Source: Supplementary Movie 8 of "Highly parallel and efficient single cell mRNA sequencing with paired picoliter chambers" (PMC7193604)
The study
The authors build a microfluidic chip for single-cell RNA sequencing. Each unit has a chamber for one cell and a chamber for one barcoded mRNA-capture bead, joined by a connection channel. A blocking valve under this channel can close or open it, and a driving pump under each chamber can move liquid between the two.

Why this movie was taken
To watch a cell being exposed to lysis buffer in one unit. The view appears to be transmitted light, with no fluorescent marker evident. The wider channel and larger chamber (top) are for the bead, the large dark round object (beads are 20-40 µm); the narrower channel and smaller chamber (bottom) are for the cell. The horizontal band crossing the connection channel is the blocking valve. In the protocol, lysis buffer is loaded on the bead side, and gas in the channels isolates the liquid in the chambers. The cell type is not stated for this movie (the paper uses human K562, mouse 3T3 and mouse ES cells). No clock, frame interval or scale bar is given.

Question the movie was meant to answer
What happens to the cell, and to the liquid in the two chambers, as the valve and pumps are operated?

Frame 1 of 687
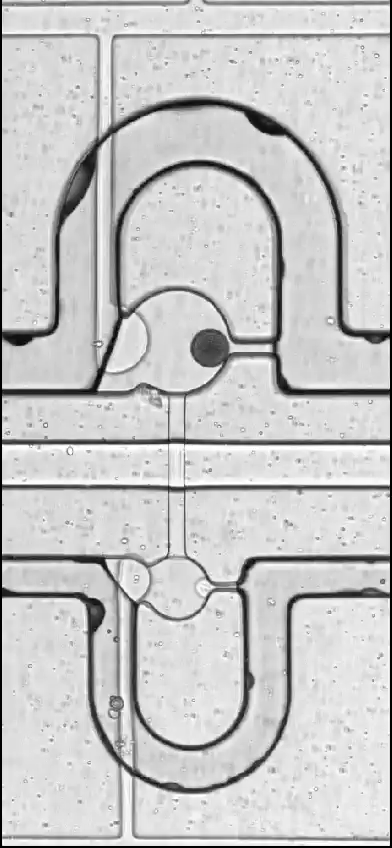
A single living cell and a barcoded mRNA-capture bead sit in separate picoliter droplets, one on each side of the connection channel. The cell is most likely the small, bright, round body at the mouth of the narrow trap leading out of the lower chamber. Its refractile edge suggests that its plasma membrane is still intact and holds in cytoplasm denser than the surrounding liquid. The much larger, dark bead rests at the equivalent trap in the upper chamber, where flow probably carried and lodged it during loading. Heavy dark outlines along the looped channels fit gas-liquid or gas-wall boundaries, so gas appears to isolate each chamber's liquid.

By protocol, the bead's liquid contains lysis buffer. Once the valve opens and the pumps push this buffer across, it should reach the cell by flow and diffusion. Lysis buffers typically contain detergent that dissolves the plasma membrane, releasing mRNA that can then hybridize to the bead's capture oligos. Keeping the liquids apart until then protects the cell from early lysis and its transcripts from loss or mixing with a neighbour's.

The movie tests whether this delivery lyses the cell. The cell shows no lysis yet, which fits a closed valve, although the valve's state cannot be read directly from this frame.

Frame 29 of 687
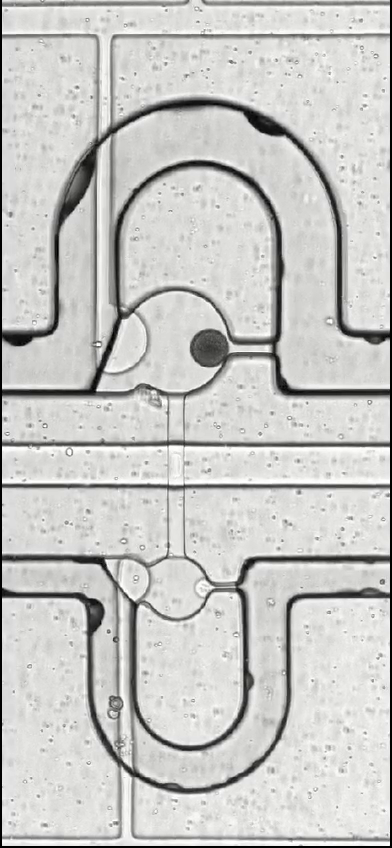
The cell stays intact in its trap, still round and bright-edged, so there is no sign that lysis buffer has reached it. The bead is also still seated, and the liquid boundaries in both chambers hold their positions, so no bulk exchange is evident.

What changes is the barrier protecting the cell. Where the valve crosses the connection channel, the bright patch that spanned the crossing shrinks progressively into a smaller, rounded outline. This patch is probably where the flexible valve membrane presses against the channel, so its shrinkage suggests that valve pressure is falling and the membrane is beginning to peel away. This supports the earlier reading that the valve started closed. Because some of the patch remains, the seal may be only partly released.

Even with a path around the patch, detergent would have to cross the long, narrow channel. Without pumping, it would move mainly by diffusion, which could delay its effect on the plasma membrane.

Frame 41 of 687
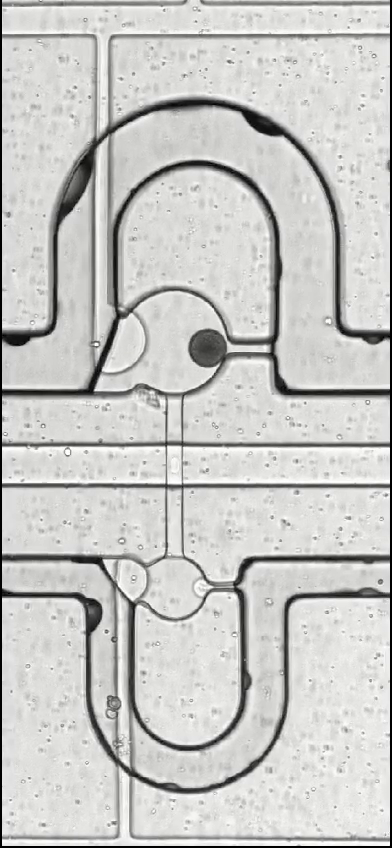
The cell remains unlysed, and the two compartments still show no visible exchange. Its rounded, bright outline stays in the trap without swelling, blebbing or fading, so its plasma membrane probably still holds. Detergent has therefore probably not reached it at an effective concentration. The bead stays lodged, and the liquid boundaries keep their shape in both chambers. The slight displacement at the end affects the whole field, so it is not flow.

The only candidate change is at the valve, where the remaining contact patch contracts a little further into a small oval within the connection channel. If this patch is where the membrane touches the channel, the elastic membrane is still relaxing and the seal is weakening. An opening path alone would drive little bulk flow, because nothing yet appears to be pushing on either droplet. The stable chamber contents fit pumps that have not yet been switched, leaving slow diffusion as the main possible route for detergent.

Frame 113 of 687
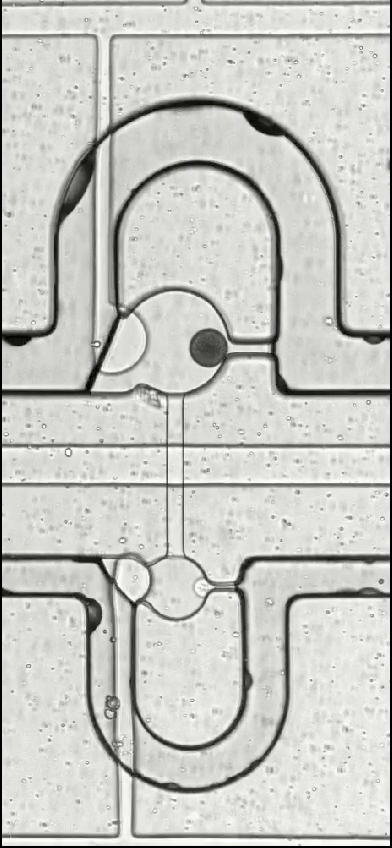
The cell now has an open liquid path to the lysis buffer, and both pumps begin small trial strokes. The remaining contact patch at the valve is gone by about frame 51, so the membrane has probably lifted fully off the connection channel.

From about frame 83 the cell-side pump rim darkens and its supply channel shifts, as if lightly pressurized, while the bead chamber's meniscus thins. Around frames 95 to 99 the roles swap: the cell-side pump is flat, the bead-side pump rim and supply line shift, and the cell-side gas boundary thins. The cell-side pump then swells a little again around frame 103 and at frames 111 to 113. Each stroke on one side is met by a yielding meniscus on the other, which is the first evidence that the two chambers are connected.

The volumes moved are small, and part of the connection channel probably still holds the cell's own liquid, so little detergent should have arrived. The cell still sits in its trap with a bright interior, a sharp dark edge and undiminished contrast, so its plasma membrane is not visibly broken. The bead also stays seated.

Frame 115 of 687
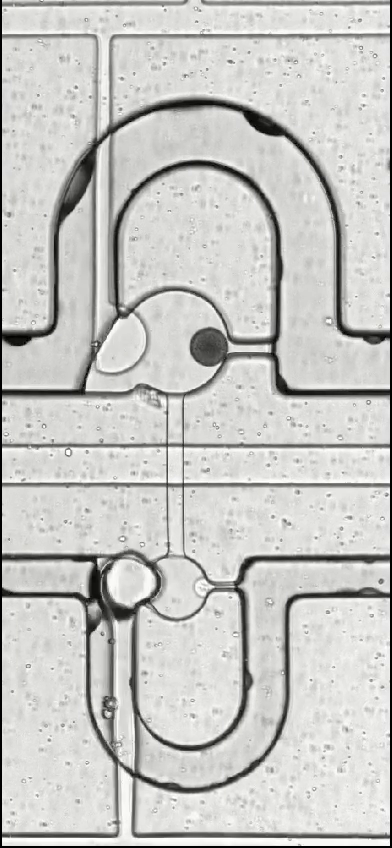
The cell-side pump now makes its first full stroke, completed within two frames and much larger than the trial strokes before it. Its membrane bulges into the liquid beside the cell, so the pump becomes a complete bright disc with a thick dark rim where the membrane is steeply bent. The bead chamber's meniscus moves slightly outward and thins as its straight edge becomes curved, as expected if liquid passed through the open connection channel. The gas-liquid boundary at the cell-side pump also bows outward and reaches the residual drop on the gas-channel wall, whose outline changes, so part of the stroke probably goes toward the gas instead of the bead.

The cell stays in its trap, bright-edged and round, with no visible lysis. This fits a flow running mainly away from the cell, which would bring it little detergent. The bead also stays seated. A return stroke, drawing lysis buffer back, would probably be needed for rapid exposure.

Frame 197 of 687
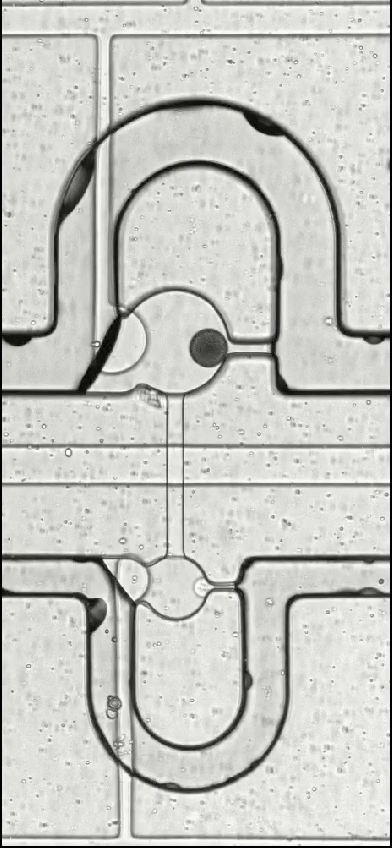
The cell-side pump is now working back and forth, pushing liquid toward the bead and then drawing it back, so the cell gets repeated chances of exposure to lysis buffer. The first bulge flattens by about frame 121. A smaller bulge follows near frame 125, a second full stroke near frame 155, and weaker ones around frames 167 to 175 and 185. After each one the bead chamber's boundary regains a dark, nearly straight edge, which suggests that displaced liquid came back through the open connection channel. At rest that edge is now thicker than before pumping began. The bead-side pump shows no stroke of its own.

At this scale flow is smooth and largely reversible, so one cycle may mostly return the cell's own liquid. Repeated strokes probably help by stretching the boundary between the liquids, so detergent can diffuse across it.

The cell keeps a round, bright outline in its trap with undiminished contrast, so there is no sign of lysis. Either too little detergent has arrived, or membrane damage is not yet visible without a stain. The bead stays seated throughout.

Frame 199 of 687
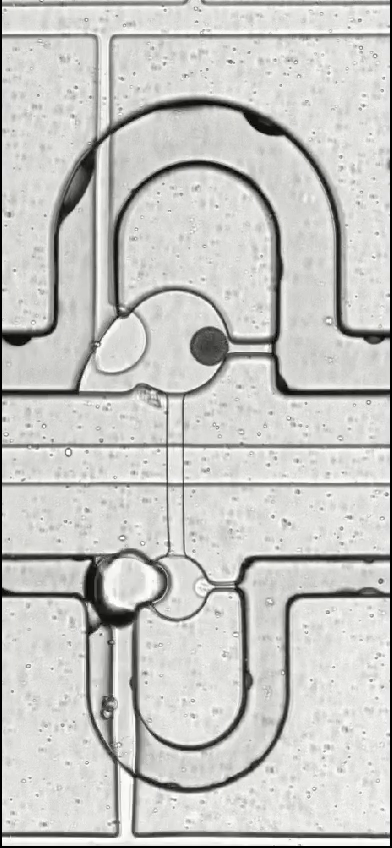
The cell-side pump fires again, driving the cell's own liquid toward the bead, so this stroke should briefly reduce the cell's exposure to lysis buffer. Within two frames its membrane bulges into a thick-rimmed dome and its supply line broadens, as expected under pressure. The bead chamber's meniscus jumps outward and thins into a curve, fitting liquid arriving through the open connection channel. The bead-side pump's whole outline is now visible because that meniscus has moved past it, not clearly because it has fired. The cell-side gas boundary is also pushed out across the channel, so some of the displaced volume again goes toward the gas.

The cell remains round and bright in its trap, without visible swelling, blebbing or fading. Its position may slow exposure: the path from pump to connection channel largely bypasses the trap, so any detergent returning on relaxation would probably need to diffuse the last stretch. Membrane permeabilization too subtle to see without a stain remains possible. The bead stays seated.

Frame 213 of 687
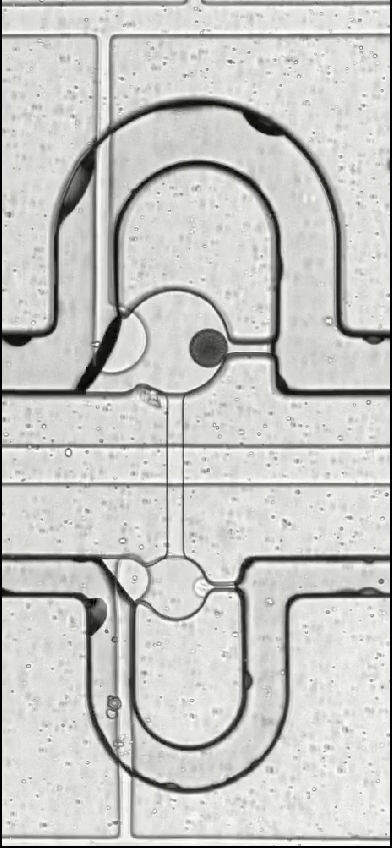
The cell-side pump relaxes, giving the cell another chance of exposure as liquid is drawn back from the bead chamber. The pump membrane holds its full bulge at first, has shrunk to a smaller dome by frame 204, and lies flat by frame 208. The bead chamber's meniscus has already snapped back to its straight, dark resting edge while that dome is still partly raised. Most of the displaced liquid therefore probably returns through the connection channel early in the recoil, carrying some lysis buffer if the two liquids mixed during the push. The cell-side gas boundary also retreats, so part of the refill comes from liquid that had bulged toward the gas. Both chambers then stay still.

The cell keeps its bright, round outline in the trap, with no visible lysis. Detergent may still be too dilute beside it, or may have begun permeabilizing the membrane without changing its outline. The bead does not move, so its mRNA-capture surface stays in place during the reversal.

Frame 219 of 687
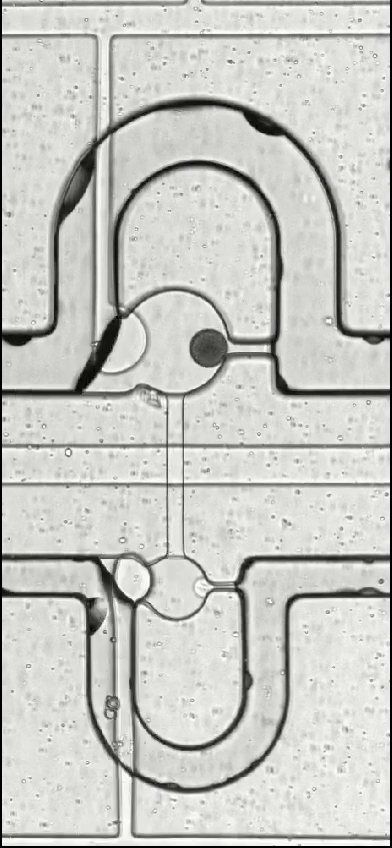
The cell-side pump completes another push and most of its recoil, so the cell now sits beside liquid that is repeatedly traded with the lysis-buffer side. By frame 215 the pump membrane bulges into the large thick-rimmed dome, and the bead chamber's meniscus moves out and thins, as liquid arrives through the open connection channel. By frame 219 only a small dome remains and that meniscus is nearly back at its straight, dark resting edge. Most of the displaced liquid has therefore probably already returned. This closely repeats the previous stroke about 16 frames earlier, with a fast push and slower final relaxation, which suggests regular cycling.

Each cycle may carry a little more detergent toward the cell, because diffusion across the stretched liquid boundary is not undone by flow reversal. The cell nevertheless stays round and bright-edged in its trap, so lysis is not yet evident, although subtle permeabilization cannot be excluded. The bead remains seated.

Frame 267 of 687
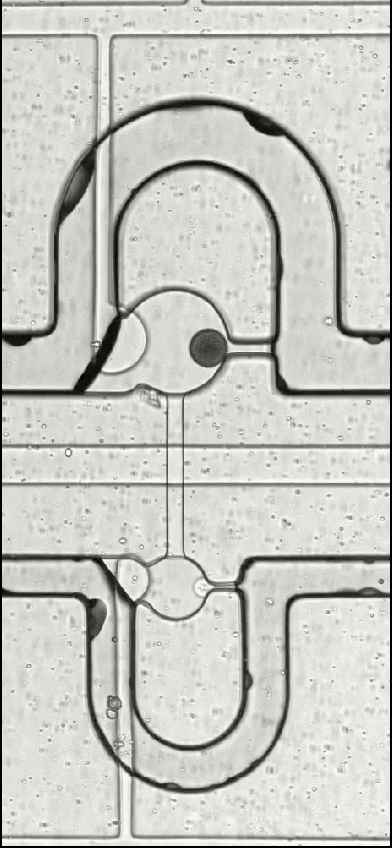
The cell goes through two more push-and-return cycles, so its liquid keeps being traded with the lysis-buffer side. By frame 227 the cell-side pump forms a moderate dome and the bead chamber's meniscus thins only partly; the pump is nearly flat by frame 239. A much larger stroke follows at about frame 253. The dome then spreads well into the cell chamber, the connection channel wall is pushed aside at its mouth, and the bead meniscus thins and bows outward, which fits liquid moving toward the bead. By frame 257 only a small dome remains and that meniscus is dark again, and the pump is flat by frame 267. The final recoil may have left some lysis buffer in or near the cell chamber.

The residual liquid on the cell-side gas-channel wall is drawn into a longer, tapered shape after the large stroke, probably because the bulging boundary touched it. A little of the cell's liquid could therefore be left outside its chamber.

The cell stays round and bright-edged in its trap, with contrast within about a tenth of its earlier level, so lysis is still not evident, although early permeabilization could be invisible without a stain. The bead remains seated.

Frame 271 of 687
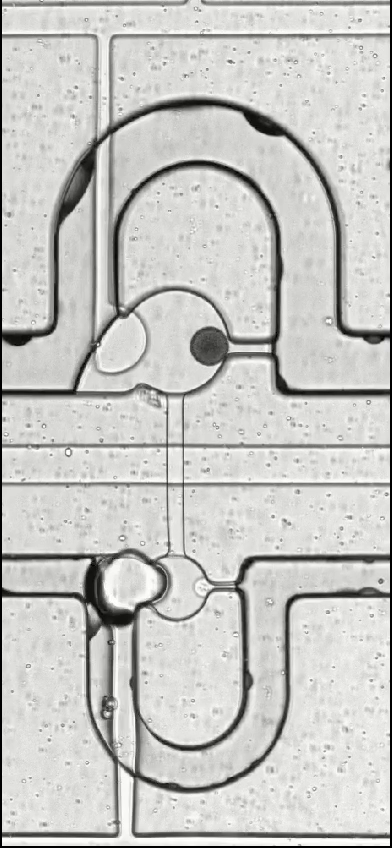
The cell-side pump ends a brief rest with another push, again driving the cell's liquid toward the bead before any return flow can bring lysis buffer back. Both chambers are still at rest at frame 268. By frame 271 the pump membrane has bulged fully and its supply line has widened under pressure, while the bead chamber's meniscus has thinned and bowed outward as liquid arrives. The bulge also forces liquid against the gas side, reaching the residual drop on the channel wall and reshaping it. This strengthens the earlier idea that the pushed-out boundary touches that drop, so some liquid could be exchanged with it.

Detergent left near the cell by the previous recoil may now be partly swept back, though the sheltered trap should feel little of this flow. The cell stays in place as a pale, round body with a sharp edge and a few interior granules, much as before the push, so this stroke has not visibly ruptured it. Early permeabilization remains possible. The bead stays seated.

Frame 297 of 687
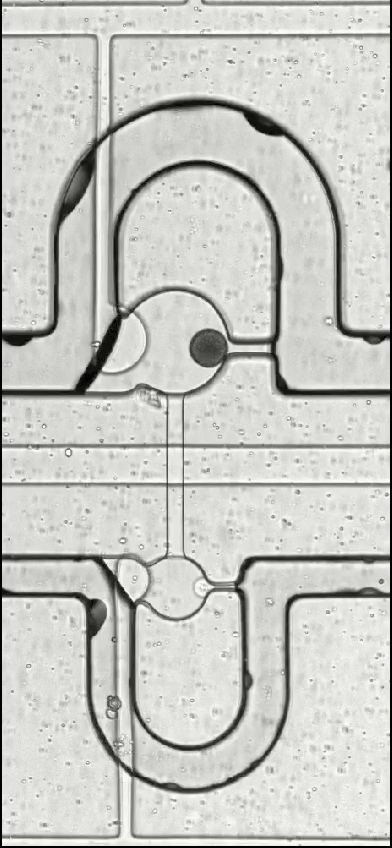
The cell goes through two more pump cycles, so the liquid beside it is again traded with the lysis-buffer side. After the full push, the cell-side pump has shrunk to a small dome by frame 275, with the bead chamber's meniscus already back at its dark resting edge, and lies flat by frame 280. It is raised again by frame 284, then deflates gradually to flat by frame 297. During this second stroke the bead meniscus thins less than at frame 271. The sampled part of the stroke therefore displaces less liquid, although a taller peak could have fallen between frames.

Both recoils end in a return toward the cell, and each probably leaves a little more detergent mixed into its chamber. The cell nevertheless stays in its trap as a pale, round, faintly granular body, with no clear swelling, fading or loss of outline. Lysis is still not evident, though early permeabilization could go unseen without a stain. The bead remains seated, ready to capture any mRNA released.

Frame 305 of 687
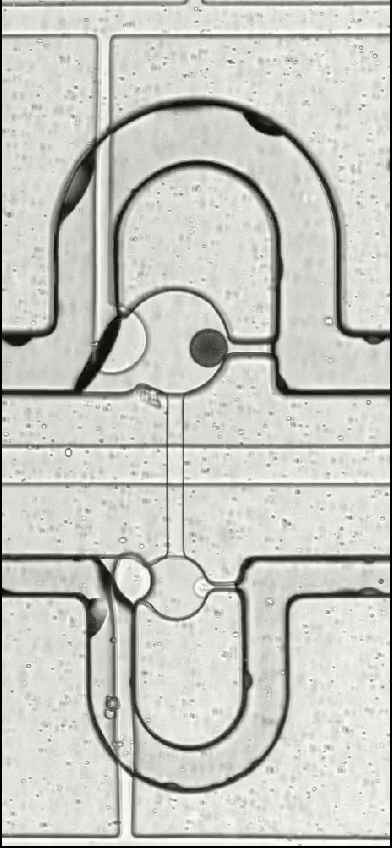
The cell goes through another full push and most of its recoil, so its chamber again exchanges liquid with the lysis-buffer side. By frame 300 the cell-side pump membrane bulges deeply into the liquid and its supply line widens under pressure, while the bead chamber's meniscus thins and bows outward, as expected if liquid arrives through the open connection channel. By frame 304 only a small dome remains and that meniscus is dark and straight again, so most of the displaced liquid has probably returned, carrying whatever detergent mixed in. The dome persists at frame 305, so a little return flow may remain.

The strong gas-side bulge overlaps the residual wall drop, which is left paler and reshaped, again suggesting contact.

The cell stays in its trap as a pale, round, faintly granular body during both push and recoil. Detergent has therefore not visibly broken it up, although leakage through a permeabilized membrane could go unseen without a stain. The bead stays seated.

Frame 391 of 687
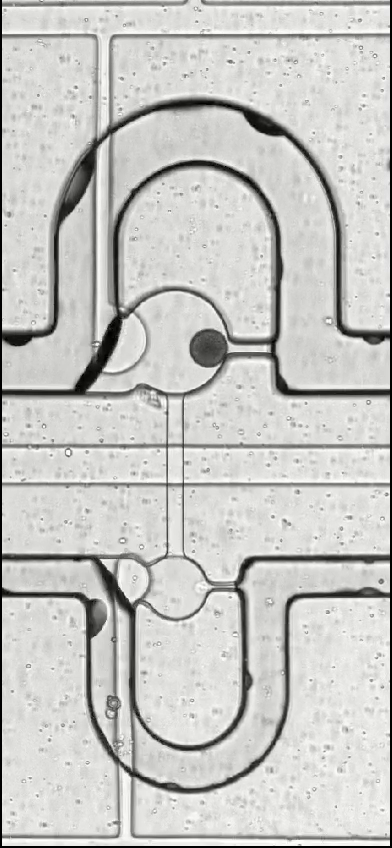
The cell begins to lyse visibly, fading where it sits in the trap. Its contrast is still near its starting level as the last stroke recoils, falls by about a third by frame 313, and is down to half by about frame 330, all while the pumps are at rest after a recoil. The dark edge that marked the boundary between dense cytoplasm and the surrounding liquid weakens most, while the interior granules remain. The outline keeps its place and size, without swelling, blebbing or a burst. The trap walls beside it keep their contrast, so neither focus nor a large change in the liquid explains the loss. The best reading is that detergent carried in by earlier strokes has permeabilized the plasma membrane, so soluble cytoplasm, probably including some RNA, leaks out and the cell loses the density that made it refractile.

Pumping then resumes. The cell-side pump makes full strokes at about frames 339, 353 and 383 and a smaller one at frames 365 to 371, and each thins the bead chamber's meniscus. Contrast drops again across the first two strokes and is just under a third of its starting level by frame 391. These strokes probably renew detergent beside the cell and carry leaked contents toward the bead, which stays seated.

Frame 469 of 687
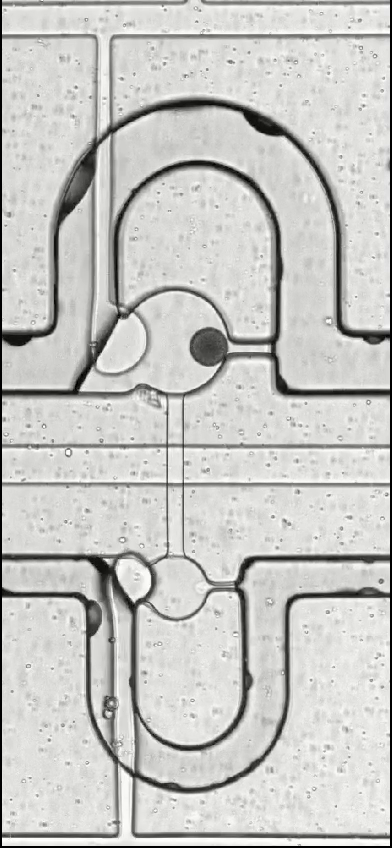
The cell remnant now gets its first strong push from the lysis-buffer side, because the bead-side pump joins in. The cell-side pump acts first: it is partly raised near frame 401 and makes two separate full strokes at about frames 415 and 429, each thinning the bead chamber's meniscus, then lies flat. From about frame 447 the bead-side pump swells, and by frame 453 it is a thick-rimmed dome over a widened supply line. The cell-side pump stays flat meanwhile, and its gas boundary thins and bows outward. That fits liquid driven through the open channel into the cell chamber. By frame 461 the bead-side dome has largely subsided and the cell-side boundary is thick again, and by frame 469 a small cell-side dome has risen.

Alternating strokes should mix the two liquids better than passive recoil, though some of each push yields toward the gas.

The cell continues to fade in place, from just under a third to about a fifth of its starting contrast. Its dark edge is now weak and its outline perhaps a tenth narrower, so what remains is probably a leaky remnant holding organelles, nucleus and cytoskeleton, not an intact cell. Nothing bursts or leaves the trap. The bead stays seated.

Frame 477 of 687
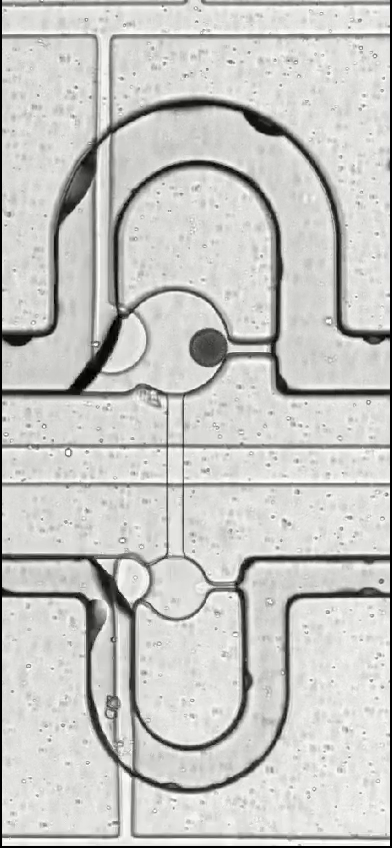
The cell remnant goes through another fast push and recoil, and this time the return draws liquid back strongly from the lysis-buffer side. By frame 472 the cell-side pump is a large thick-rimmed dome reaching well into the cell chamber, with the bead chamber's meniscus thin and bowed outward, as expected if liquid is driven toward the bead. The pump's supply line also bulges where it crosses the gas channel, so some of the pressure only deforms that crossing. By frame 477 the dome has collapsed, and the bead meniscus is thick, dark and pulled inward over its pump, which fits liquid leaving for the cell chamber, probably with detergent. The residual wall drop is smeared along the channel, again suggesting contact with the pushed-out boundary.

The cell loses more substance across this single cycle, from about a fifth to about an eighth of its starting contrast. It is left as a pale, smooth-edged body at the trap mouth, slightly narrower than the original cell and with its granules blurred. It stays put against a stroke strong enough to deform the chamber, so its fading is loss of contents in place, not departure. No burst is visible, and the bead stays seated.

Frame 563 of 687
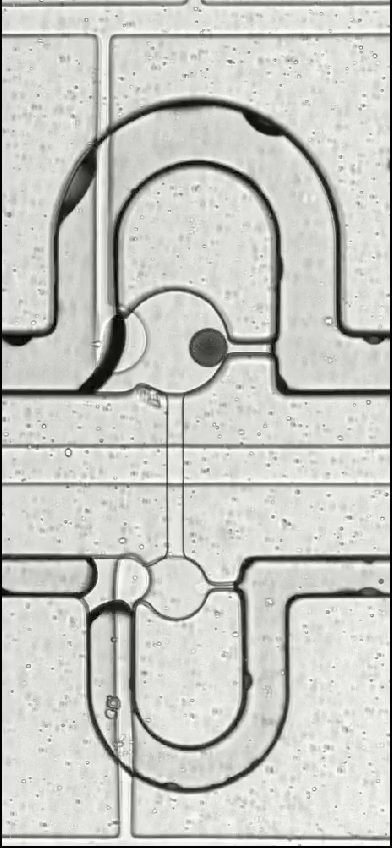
The cell chamber now takes in liquid from the lysis-buffer side and appears to keep some. By frame 487 the bead-side pump is rising, and the cell-side meniscus is thin and bowed outward as liquid arrives. At frame 493 the bead-side pump is a full dome and the bulging liquid touches the residual wall drop. By frame 495 the two have merged across the gas channel, leaving separate gas fronts in the inlet and the loop.

At frame 521 the cell-side pump gives a very large push, swelling along its supply line too, and relaxes by about frame 531. A moderate stroke follows at frame 541 and another very large one at frame 551, which is flat by about frame 561. The bead chamber's resting meniscus moves progressively inward, fitting net transfer toward the cell; capillary suction from the newly curved fronts may have contributed.

The cell remnant fades further, to less than a tenth of its starting contrast, but a faint round body still marks the trap mouth. Its dark edge is nearly gone while its pale, mottled interior persists. That fits a cell whose membrane and soluble cytoplasm have largely been removed, leaving a residual core. Whether this is the nucleus cannot be told without a stain. The bead stays seated.

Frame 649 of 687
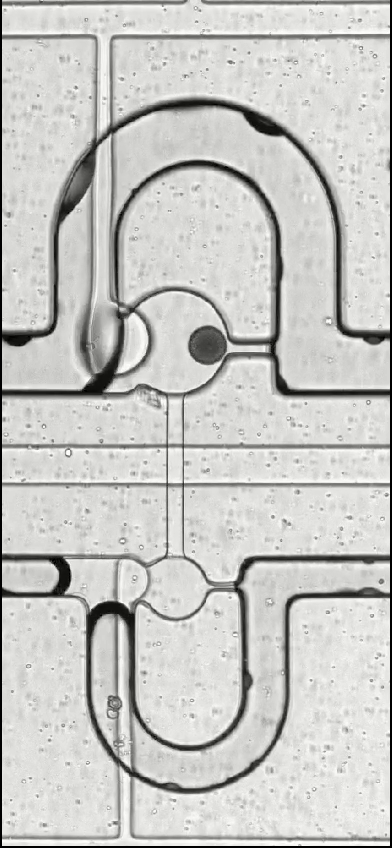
The last visible remnant of the cell disappears from the trap in this interval, just before and during the largest push yet from the lysis-buffer side. The cell-side pump first makes a run of moderate strokes, at about frames 575, 583, 593, 603 and 611, each returning to flat. Through these strokes the pale remnant loses its outline, and by about frame 620 it has broken up into a few faint specks.

At frame 627 the bead-side pump swells abruptly, and by frame 631 it has ballooned across much of its chamber. Both cell-side gas fronts flatten and retreat by about two cell diameters along the inlet and loop, direct evidence that liquid crossed the open connection channel, probably carrying detergent. By frame 649 that pump is mostly deflated and the fronts have sprung back, but the inlet front stays further out than before, so some transferred liquid may remain.

No cell body can be made out at the trap afterwards. Because the remnant faded and broke up where it sat, this fits completed detergent lysis better than escape of an intact cell, although the last specks could have been washed away. The large stroke carries the bead slightly toward the connection channel. It then returns a little past its old position and stays beside its trap, available to capture any released mRNA.

